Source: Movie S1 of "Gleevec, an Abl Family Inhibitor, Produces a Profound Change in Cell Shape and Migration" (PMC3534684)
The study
The authors use NBT-II cells, a rat bladder carcinoma line, plated at low density on collagen-coated glass, to ask how Gleevec (imatinib), an inhibitor of Abl family kinases, affects cell shape, adhesion to the substrate and migration. Cells were cultured for 4-12 h on type I collagen before imaging; on this coating the line is known to behave as single cells rather than as an epithelial sheet.

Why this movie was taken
It is the control, with no inhibitor, for comparison with movies of Gleevec-treated cells. It shows a single cell on collagen (10 µg/ml) in one panel, by differential interference contrast (DIC) with a 60× objective. There is no fluorescent marker; the grey shading comes from optical gradients in the cell, so bright and dark sides are not a stain. Frames are 10 s apart, 61 frames in all; the printed clock runs from 00:00 to 10:00 (taken as min:s, which fits the interval). No scale bar is visible in the frames seen.

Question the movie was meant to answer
What do the shape, edges and movement of an untreated NBT-II cell on collagen look like over time?

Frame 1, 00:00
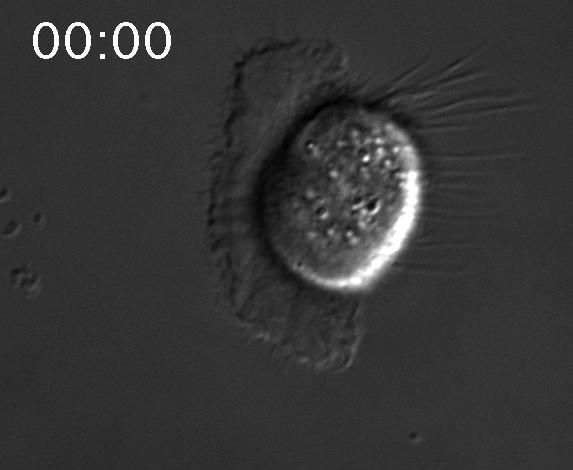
This lone NBT-II carcinoma cell is already polarised for crawling, with a broad, thin lamella wrapped around one side of a tall, rounded body and fine fibres trailing from the other. In crawling cells generally, Arp2/3-branched actin pushes the front membrane forward, integrins (mainly α2β1-type receptors on collagen) anchor it, and myosin II contraction draws the body along while rear adhesions let go. Abl kinases act on this cycle through actin regulators and adhesion turnover, so this untreated cell sets the baseline for judging what Gleevec changes.

The lamella is so flat that it barely shifts the light, whereas the steep sides of the body give strong DIC shading; the organelles and nucleus are evidently heaped into that dome, where many vesicles or granules are resolved. Along the front, the margin is irregular and creased, which suggests ruffling, and short spikes project from it. The rear lacks a lamella. Its long, straight, roughly parallel threads are probably retraction fibres, membrane tethers still stuck to collagen where the cell used to be, although filopodia could look similar in a still. If so, the cell has been moving lamella-first, away from the fibres. One frame cannot show speed or whether the front is advancing now.

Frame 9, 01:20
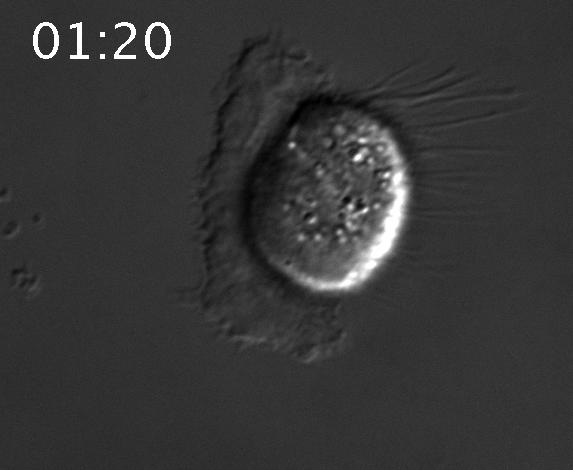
The cell is crawling lamella-first: front and body advance together, the rear lets go, and creases in the lamella sweep back from the margin toward the body. Against debris fixed to the glass, the body gains about 8% of its width in 80 s and the margin slightly less at most points, so this is a smooth glide rather than a stretch-and-snap cycle. The creases travel rearward over the glass by about 10% of a body width per minute, faster than the body advances. They are probably ruffles or folds carried by retrograde actin flow; in spreading fibroblasts, label-free texture moving inward has been used to follow such flow (PMC2535565). If so, only part of the actin built at the front becomes edge advance. A few fine spikes, probably filopodia, reach ahead of the lower front flank. The rear corners of both lateral wings draw inward, consistent with adhesion release at the sides.

Most rear threads keep nearly the same distal anchorage as the body moves away, which strengthens their reading as retraction fibres; the lowest ones fade, perhaps by detaching or shrinking. The granules travel with the body, with modest rearrangement among themselves.

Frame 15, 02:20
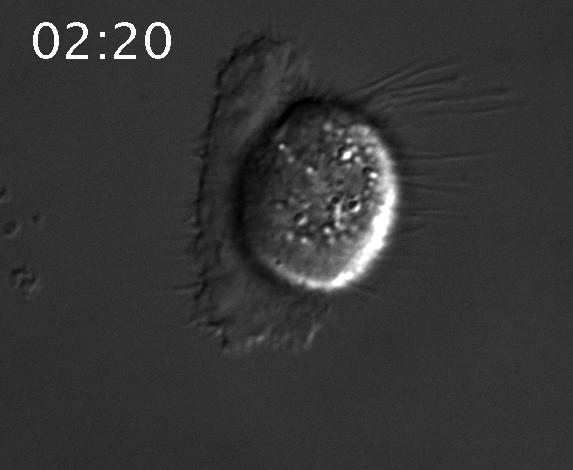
The cell keeps gliding lamella-first at much the same pace: the body advances by about 7% of its width in 60 s, without a sudden rear snap. The front moves unevenly, gaining more along its lower half than at its middle, where the lamella narrows slightly because the body has moved farther than the margin. Creases still sweep back from the margin, so protrusion at the middle is probably close to balanced by rearward flow, and edge and body are only loosely coupled.

The rear edges of both lateral wings withdraw faster than the body moves, which suggests that side adhesions are releasing under actomyosin tension. More fine spikes project from the lower front flank. They are probably filopodia, built from bundled actin, though threads exposed by local edge withdrawal could look similar. Rear threads stay anchored roughly in place as the body leaves them, again fitting retraction fibres.

Inside, a loose granule cluster becomes a short row by 01:50 and stays so, perhaps through microtubule-based transport, although DIC cannot identify the organelles or tracks.

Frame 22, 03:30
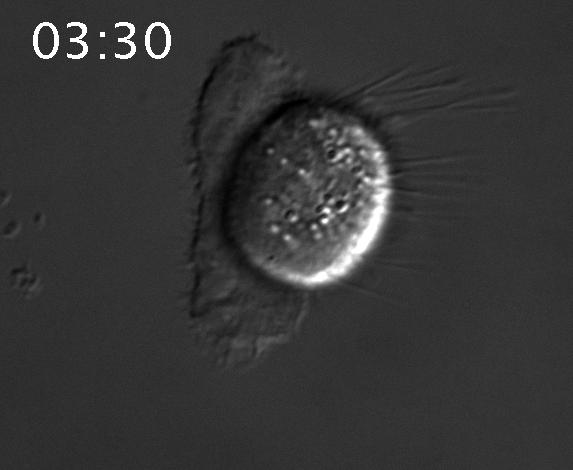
The cell keeps crawling, but the lead in protrusion passes from the lower front to the upper front. The upper margin advances by roughly the same distance as the body, while the stretch below the middle hardly moves. With the body's front still gaining, the lamella narrows there. Actin assembly and adhesion are probably regulated locally along the front, so protrusion shifts between sectors as the body keeps moving.

The lower wing pushes out sideways as its rear edge withdraws, so it is remodelled rather than simply retracted. The fine spikes on the lower front are mostly gone by 03:30; because the margin there has barely advanced, they probably shrank back, as filopodia do.

The body's front gains more than its rear, slightly widening the body. From 02:40 the rear rim is notched where threads join it, which suggests that the still-anchored retraction fibres are under tension and may resist rear movement. Inside, the granule row loosens into separate granules, so that alignment was transient.

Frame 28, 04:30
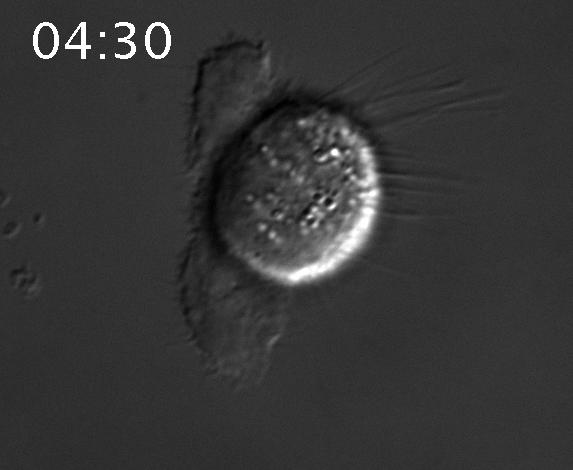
The cell keeps gliding at about 7% of its body width in 60 s, but protrusion switches back to the lower front. This sector advances about as far as the body, while the upper margin gains much less. The lead has now alternated between sectors, which strengthens the idea that actin assembly and adhesion are controlled locally along the front.

At the middle, the body again outpaces the margin, thinning the lamella there to a narrow strip between two lateral lobes. The body therefore probably moves on traction from adhesions spread across both lobes rather than from protrusion directly ahead, although forces are not measured here.

Both lobes withdraw their rear edges, leaving the upper one narrow and square-cornered, while the lower one also extends sideways. Short threads where the upper lobe meets the body may be new retraction fibres. Older fibres on the lower rear fade almost completely, probably by detaching. At the upper rear, one fibre keeps its far end fixed, whereas the longest two, which now meet in a Y, draw their visible ends inward about as far as the body moves, so their outer attachments are probably slipping or peeling off. Other fibres still notch the rim, without stopping its steady advance.

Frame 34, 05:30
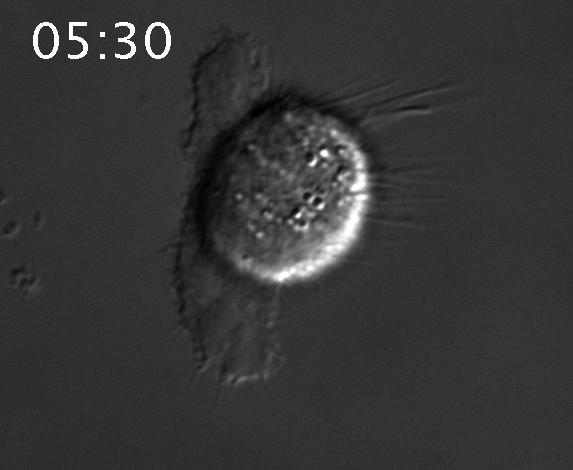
The cell keeps gliding, its body advancing by about 7% of its width in 60 s, but the lateral lobes now spread sideways and rearward instead of drawing in behind. The upper lobe pushes outward and its square corner rounds off, while the lower lobe fills out at its rear corner and ends in a blunt, creased edge, probably a small ruffle. Rear-edge withdrawal in the lobes is therefore intermittent: renewed actin assembly or lower local contraction could each let these edges re-extend.

Ahead of the body, the lower front gains roughly half the body's advance and the upper front hardly moves, so the body has nearly caught the margin at the middle. This again fits traction carried by the lobes.

At the upper rear, the steepest thread swings down toward its neighbours between 05:00 and 05:20 and then looks shorter, probably because its distal anchor let go. From 05:10 the stem of the Y-shaped fibre below it thickens, which suggests that two tethers are being drawn together along their length. The remaining threads still notch the rim without halting the body.

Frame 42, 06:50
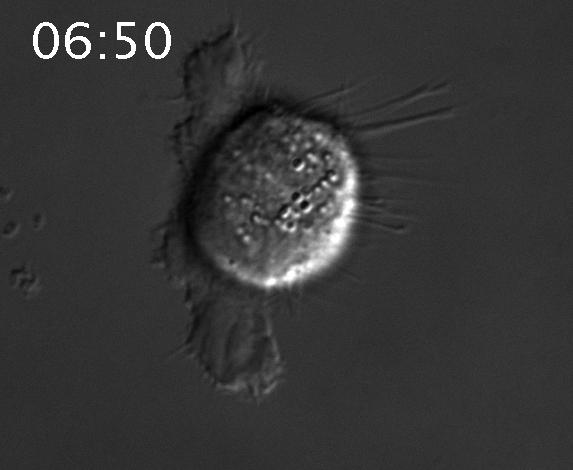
The cell keeps crawling but more slowly, its body gaining about 7% of its width in 80 s, and protrusion now restarts at the stalled front. A blunt, ragged tongue pushes out just below the middle, mostly between 05:40 and 06:10, then barely advances. It gains up to twice the body's advance, probably through a local burst of actin assembly that stopped or was balanced by retrograde flow, since creases keep sweeping back behind the margin.

The upper margin moves forward about as far as the body, indented where a fine spike projects. The lower lobe's front edge withdraws beside the new tongue and its interior creases, while its tip still extends sideways, so gain and loss coexist within one lamella. The upper lobe narrows to a spiky point.

At the rear, the lowest prominent fibre shortens: its thickened tip moves inward about twice as far as the body, which suggests that its collagen anchor is slipping or has released. The two upper fibres, forked near their far ends at 06:10, zip together outward until the lower one forms a single thick strand by 06:50, so neighbouring tethers merge or lie side by side. The deepest rim notch smooths out by 06:10, perhaps from falling tension. Inside, granules form another row, extending toward the upper rear.

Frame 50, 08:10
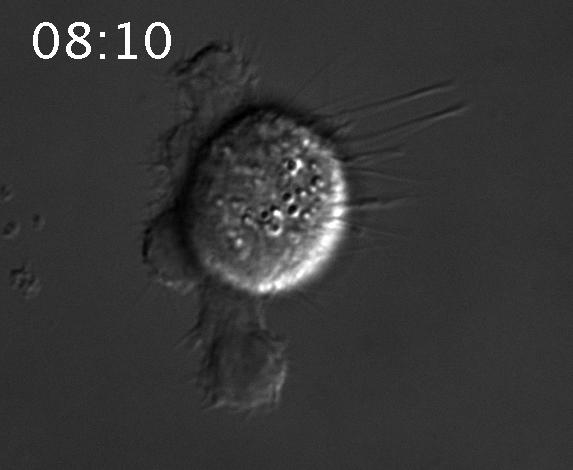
The cell keeps crawling at a similar slow pace, its body gaining about 6% of its width in 80 s, while it rebuilds the front on both sides of the middle. The ragged tongue resumes growth, so its stall was only a pause, and from about 07:20 it rounds into a smooth-edged fan. Actin assembly probably now runs evenly along its margin. The upper front also advances, by about twice the body's gain, and stays ragged.

The lateral lobes are reshaped. The upper one pulls in its spiky tip and ends in a dark ridge, probably a ruffle. The lower one still extends sideways, but its front edge withdraws, leaving short spikes, and its neck to the body thins. Protrusion seems to be shifting from this lobe to the new fan, perhaps through competition for actin or membrane.

At the rear, the fibre with the thickened tip shortens until its tip almost reaches the body, confirming that its anchor released. The long upper fibres remain anchored.

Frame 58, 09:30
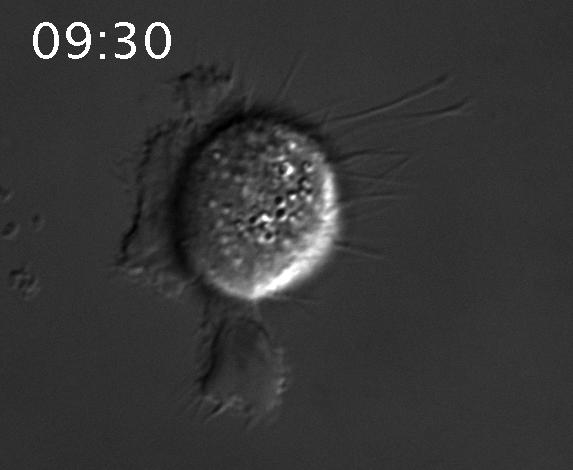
The cell rebuilds a continuous leading lamella ahead of its body, while the body slows and starts to veer. It gains only about 4-5% of its width forward in 80 s and drifts a further 3-4% sideways toward the lower lobe. By 08:40 the cleft between the fan and the upper front has filled, and the joined margin then advances most at its lower corner; over the whole interval it gains about three times as much as the body. Actin assembly is probably now coordinated across these formerly separate sectors, replacing the strip that the body had nearly overrun.

The upper lobe withdraws toward the body and shrinks to a ragged stub, while fine threads appear beside it, probably retraction fibres. This fits protrusion shifting to the centre, but the lower lobe supports it only partly: its front flank draws in, yet its spiky tip still edges outward. The body forms a small point at that lobe's neck. With the sideways drift, this suggests that the lobe is pulling on the body, although weaker pull from the shrinking upper lobe could also turn it.

The long rear fibres stay anchored but look more bent, suggesting lower tension or a shift of their base as the body veers. The granule row persists.

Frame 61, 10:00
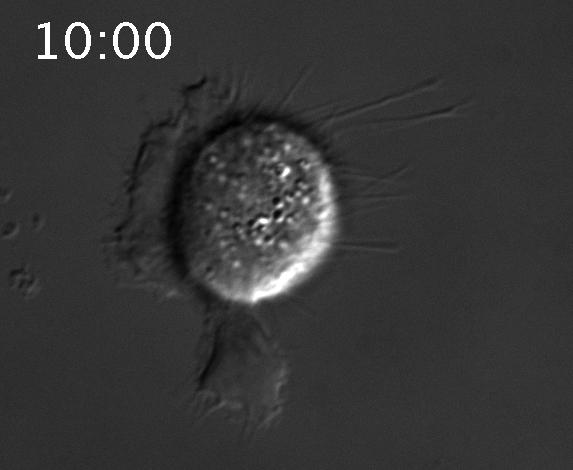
The cell ends the movie with its lamella still pushing ahead, but its body now moves diagonally, gaining about 1.5% of its width forward in 30 s and at least as much sideways toward the lower lobe. The lower front corner again leads, advancing several times as far as the body. At 09:40 the margin's sharp ridge lies behind a fainter outer edge, and by 09:50 it has broken up into a ragged margin. This probably reflects a ruffle being swept back by retrograde actin flow, as earlier creases were, while new membrane protrudes ahead.

The upper lobe keeps narrowing into the front, leaving more fine threads, whereas the lower lobe hardly changes in outline and probably still bears load, given the body's drift toward it.

At the rear, the lowest fibre swings and lengthens, its tip moving outward farther than the body moves away, so it is probably not held at a fixed point along its length; one middle fibre vanishes by 10:00, through detachment or loss of focus. The long upper pair remains.

Over ten minutes this untreated cell crawled just over half a body width while protrusion kept shifting between sectors.

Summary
This untreated NBT-II cell crawls by extending a thin lamella, moving its rounded body forward and releasing its rear. Throughout, creases sweep back from the margin at about the pace the body advances or somewhat faster, probably carried by retrograde actin flow. Actin assembly, collagen-bound integrins and myosin contraction probably drive these steps, as in other crawling cells, but none is labelled here. At 00:00 the lamella wraps the front and retraction fibres trail behind. Until about 05:30 the body glides steadily while protrusion alternates between front sectors, and by then it has nearly caught the margin at the middle. Between 05:40 and 06:10 a ragged tongue emerges near that stalled region; it rounds into a fan from about 07:20 and joins the upper front by 08:40. Meanwhile the upper lobe withdraws to a stub and the lower lobe extends sideways. The body slows after 05:30, to roughly half its earlier pace by the end, and from about 08:10 clearly veers toward the lower lobe, covering just over half its width in ten minutes. Rear fibres let go, shorten or merge individually, without a sudden snap.

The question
An untreated cell on collagen has a tall, granule-filled body, a broad, flat lamella and fibre tethers at the rear (00:00, 02:20). Its edges are ragged, ruffled and spiky, and they constantly remodel: the lamella thins to a strip at 05:30, a fan grows by 08:10, and a broad front is restored by 10:00. Movement is lamella-first and smooth, though it slows and turns late. The movie shows shape and edge behaviour clearly for this cell, but answers the question only partly. One cell over ten minutes cannot give typical behaviour, although the cell in companion Movie S2 looks alike before drug is added. No scale bar allows absolute speed, and adhesions are only inferred. Any Gleevec effect needs the treated movies; the treated cells of Movie S3 do show broader, more continuous lamellae and few rear fibres.

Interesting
1. Creases run rearward in the lamella throughout, and the body keeps advancing while the margin ahead barely moves (to 05:30). The front may therefore lose much of its actin assembly to rearward flow, with traction coming from the lateral lobes. The sweep and the mismatch are clear, their cause moderately likely. Traction force microscopy with labelled actin could test it.

2. After 05:30 the lower lobe stops moving forward, although it still lengthens sideways. The body passes it, slows and shifts toward it by about 8% of its width (05:30 to 10:00), mostly after 08:10, just as the inward sweep of creases along that lobe falls to about half its earlier speed. Stronger coupling of actin flow to adhesions there could turn the lobe into an anchor that steers the cell; loss of the upper lobe could also explain the turn. I am fairly sure of the shift and the slowing, unsure of the cause. Laser-cutting the lobe's neck, with paxillin and actin imaged, would help.

3. Neighbouring rear fibres have different fates: some fade, one shortens right up to the body (05:40 to 08:10), and upper neighbours zip together into a thick long pair (05:10 to 07:30) that persists to 10:00. Adhesion strength may vary from tether to tether, and bundled tethers may hold better. The different fates are fairly certain, the explanation tentative. Labelled integrin and membrane, on several collagen densities, could test it and rule out focus changes.

